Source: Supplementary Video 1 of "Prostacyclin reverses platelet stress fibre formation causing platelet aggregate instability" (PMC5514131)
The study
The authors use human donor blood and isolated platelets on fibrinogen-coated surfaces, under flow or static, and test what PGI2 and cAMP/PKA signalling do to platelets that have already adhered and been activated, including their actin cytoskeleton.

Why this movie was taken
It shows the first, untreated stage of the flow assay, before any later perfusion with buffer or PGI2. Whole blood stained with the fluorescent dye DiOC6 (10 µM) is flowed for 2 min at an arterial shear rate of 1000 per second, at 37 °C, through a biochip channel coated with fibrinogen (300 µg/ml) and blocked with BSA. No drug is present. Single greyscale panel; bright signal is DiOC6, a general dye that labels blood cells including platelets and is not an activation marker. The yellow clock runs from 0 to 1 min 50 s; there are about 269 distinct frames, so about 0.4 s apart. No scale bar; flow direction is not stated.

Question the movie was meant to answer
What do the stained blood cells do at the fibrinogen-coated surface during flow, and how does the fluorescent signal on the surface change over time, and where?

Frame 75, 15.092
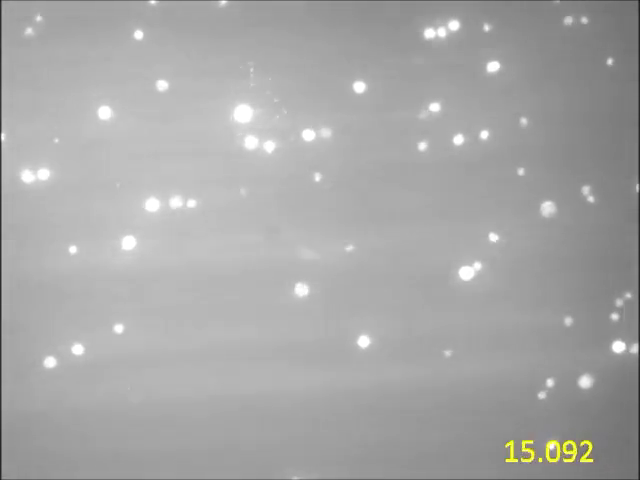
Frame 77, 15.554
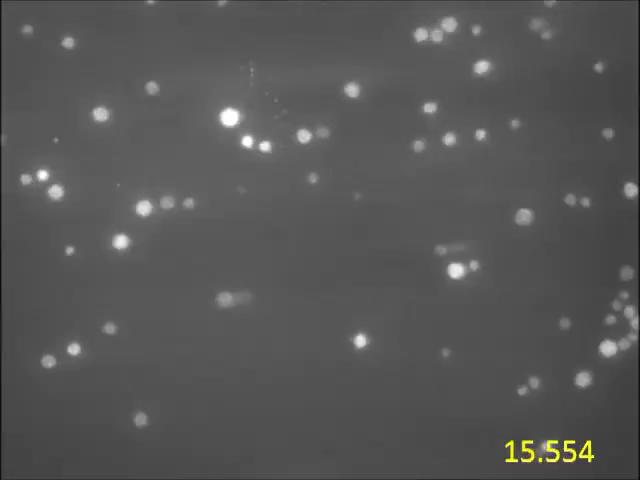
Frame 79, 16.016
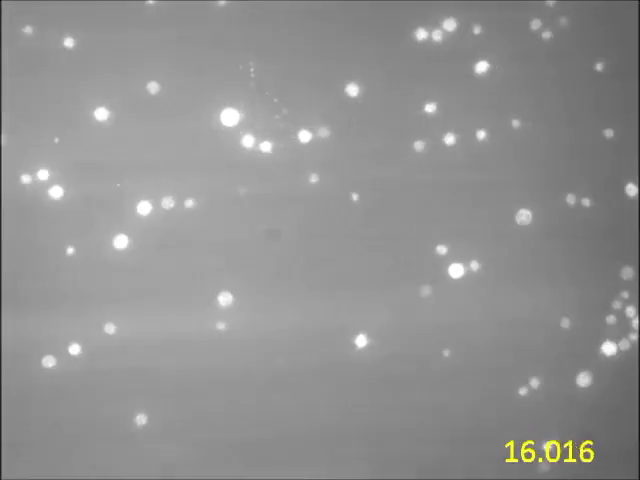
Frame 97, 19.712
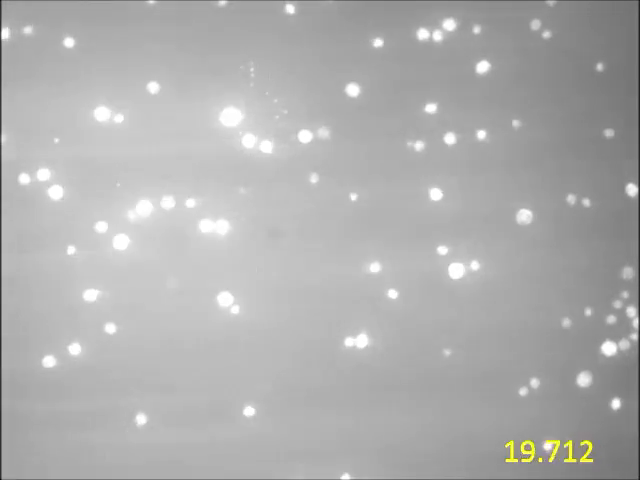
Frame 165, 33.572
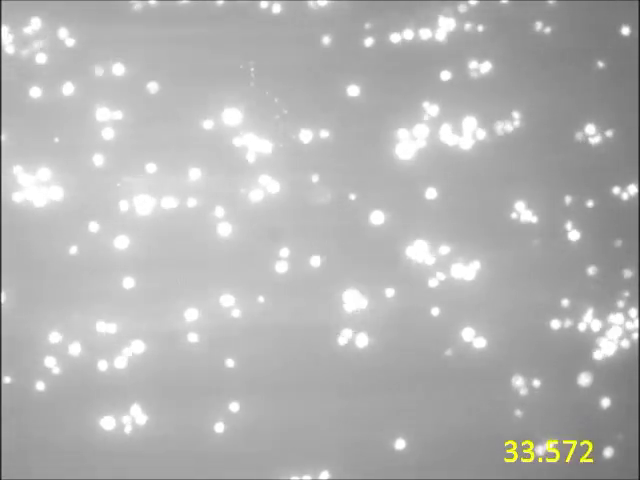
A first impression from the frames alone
The large mottled, leukocyte-like cell occupies the exact site where the most compact isolated aggregate later forms. Frames: the large, dim, textured cell arrests by frame 77 and holds through frame 108. Small bodies lie against it by frames 108-123. By frames 138-165 a tight little cluster occupies the same position, and it grows there into the rounded aggregate that lasts to the end. The earlier notes left the cell as 'lost or covered' and did not connect it to this aggregate. Established: leukocytes can bind fibrinogen through Mac-1, and activated platelets bind leukocytes through P-selectin/PSGL-1 and GPIb/Mac-1. Inference: the cell may have been a seed that platelets covered, making a mixed aggregate. A later PGI2 step might act differently on such a leukocyte-containing core. Because the cell becomes unrecognisable around frames 123-138, it could instead have left and been replaced.

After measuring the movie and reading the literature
A large stuck cell becomes an aggregate's core
One larger-than-average dyed cell stuck to the surface, stayed while smaller cells joined it one by one, and ended up inside a clump; but staying put is the rule here (none of 56 measured bodies left), and the cell is more likely a big platelet than a white blood cell, although its type was not tested.

What this cell is could not be tested: there is no nuclear or lineage marker, no scale bar, and the two other movies start after aggregates have formed. What can be tested is whether it stayed, and it did, in this one case.

The first reader saw a large mottled cell stop in the right half of the field and later found a cluster in its place. The cell appears at frame 58 and slides about 20 pixels leftward, which I infer to be downstream. At frames 75-77 the picture darkens, most bodies slip a little, and this one slips 25 pixels; a smear in frame 76 joins its old and new places. It then stays. From frame 79 to 172 its brightness never approaches background, while a small neighbour that comes and goes shows what a departure looks like. Small cells join singly: one creeps in, another lands above and swings around, a third settles beside them. The cluster that ends at 1380 pixels contains only this one early body. So the cell was covered, not replaced.

Little else about it is special. None of 56 measured early bodies lost its signal over the same frames. The cluster is fifth of nineteen in compactness, and local growth ranked only 23rd, 17th and 8th of 59 sites at frames 165, 250 and 300 before ending first. Of ten large discs, four end in big clusters, against eleven of 49 smaller ones (p=0.23); for the biggest clusters it is three of ten against four of 49 (p=0.08). A seeding effect of size is neither shown nor excluded.

The leukocyte idea is possible but unlikely. In the dark, unsaturated frame the disc is 16 pixels wide where the median is 12, the fourth largest of 61 on a continuous distribution. If the median body is a platelet, a neutrophil should be nearly twice as wide as this disc. Against my reading, the disc is mottled and it slid and slipped farther than most bodies, as a larger, loosely held cell might. Published work found almost no leukocytes on fibrinogen at arterial shear, and none adhering in citrated blood; the anticoagulant here is not stated for the flow assay.

The source paper reports total coverage and does not trace aggregate origins; its only flow figure shows fixed end points. What remains new is the history of one unidentified cell. The ordinary reading, a large platelet built over by others, is the best one.

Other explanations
- Leukocyte core of a mixed aggregate, about 12 %. For: large, mottled, dimmer than its small bright neighbours, slid and slipped farther than most. Against: only 1.4 times the median diameter; leukocytes on fibrinogen below 0.05 per field at arterial shear in one study; no adherent nucleated cells in citrated blood and tracking only below 200 per second in another. The anticoagulant of the flow assay is not stated in the paper (ACD is named for platelet preparation).
- Red cell, or platelet doublet arriving together, about 15 %. For: dim, round. Against: one near-round outline (eccentricity about 0.4). Not excluded.
- The cell left and was replaced unseen, about 3 %. Against: no dip, while a control departure is plain. Only replacement within one frame interval could escape.
- The shared site is chance in a crowded field. Partly true: 18 % of random sites also lie in clusters of 500 px or more at the end, as do 15 of 59 early bodies. Continuity is unaffected, but a special seeding role is unsupported.

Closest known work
Nearest: PMC10443630, opened (passages). Human blood, collagen at 1000 per second; leukocytes 0.03 per field on control thrombi and <0.05 per field on an immobilised-fibrinogen control surface. Same: arterial shear, fibrinogen. Differs: leukocytes identified, follow platelets, no founding cell traced.
- PMC8819951, opened (passages): DiOC6 plus Hoechst on collagen; nucleated cells attach to growing thrombi and crawl; none in citrate or EDTA blood. Differs: collagen, low shear, thrombus first.
- PMC7040538, opened (passages): larger platelets expose more receptors after activation; flow cytometry and static adhesion, not flow.
- PMC13365112, opened (passages): DiOC6 platelets on fibrinogen form stable smaller thrombi at 300-1600 per second; no single-cell origin.
- PMC6828708, abstract opening only: adherent neutrophils in inflamed venules promote microvascular clotting.
What is left as new: only the frame-by-frame history of one unidentified cell. That platelets stick to adhered platelets and build aggregates is established knowledge.

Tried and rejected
- First tracker lost the disc at the frame 76-77 step and later latched onto a neighbour; only frames 58-75 are used.
- Pattern correlation for identity across that step: 0.77 for the disc, but other discs reach 0.82 against the same template, so it is uninformative; the motion smear and site brightness replaced it.
- Correlation as a loss test across all discs fails, because saturation and neighbours lower it for bodies that stay.
- Texture as a leukocyte mark: index 0.10, but 0.09-0.11 in several other unsaturated bodies.
- Size against local coverage: rho 0.40-0.44 at frames 165-300, 0.31 at 537, but the body's own area counts and lighting is uneven. The one suggestive seeding test is p=0.08 with 10 large discs, two thresholds tried; a moderate effect could be missed.
- Bleached Videos 2 and 3: a few bright bodies persist, one inside an aggregate, arrival order unseen.

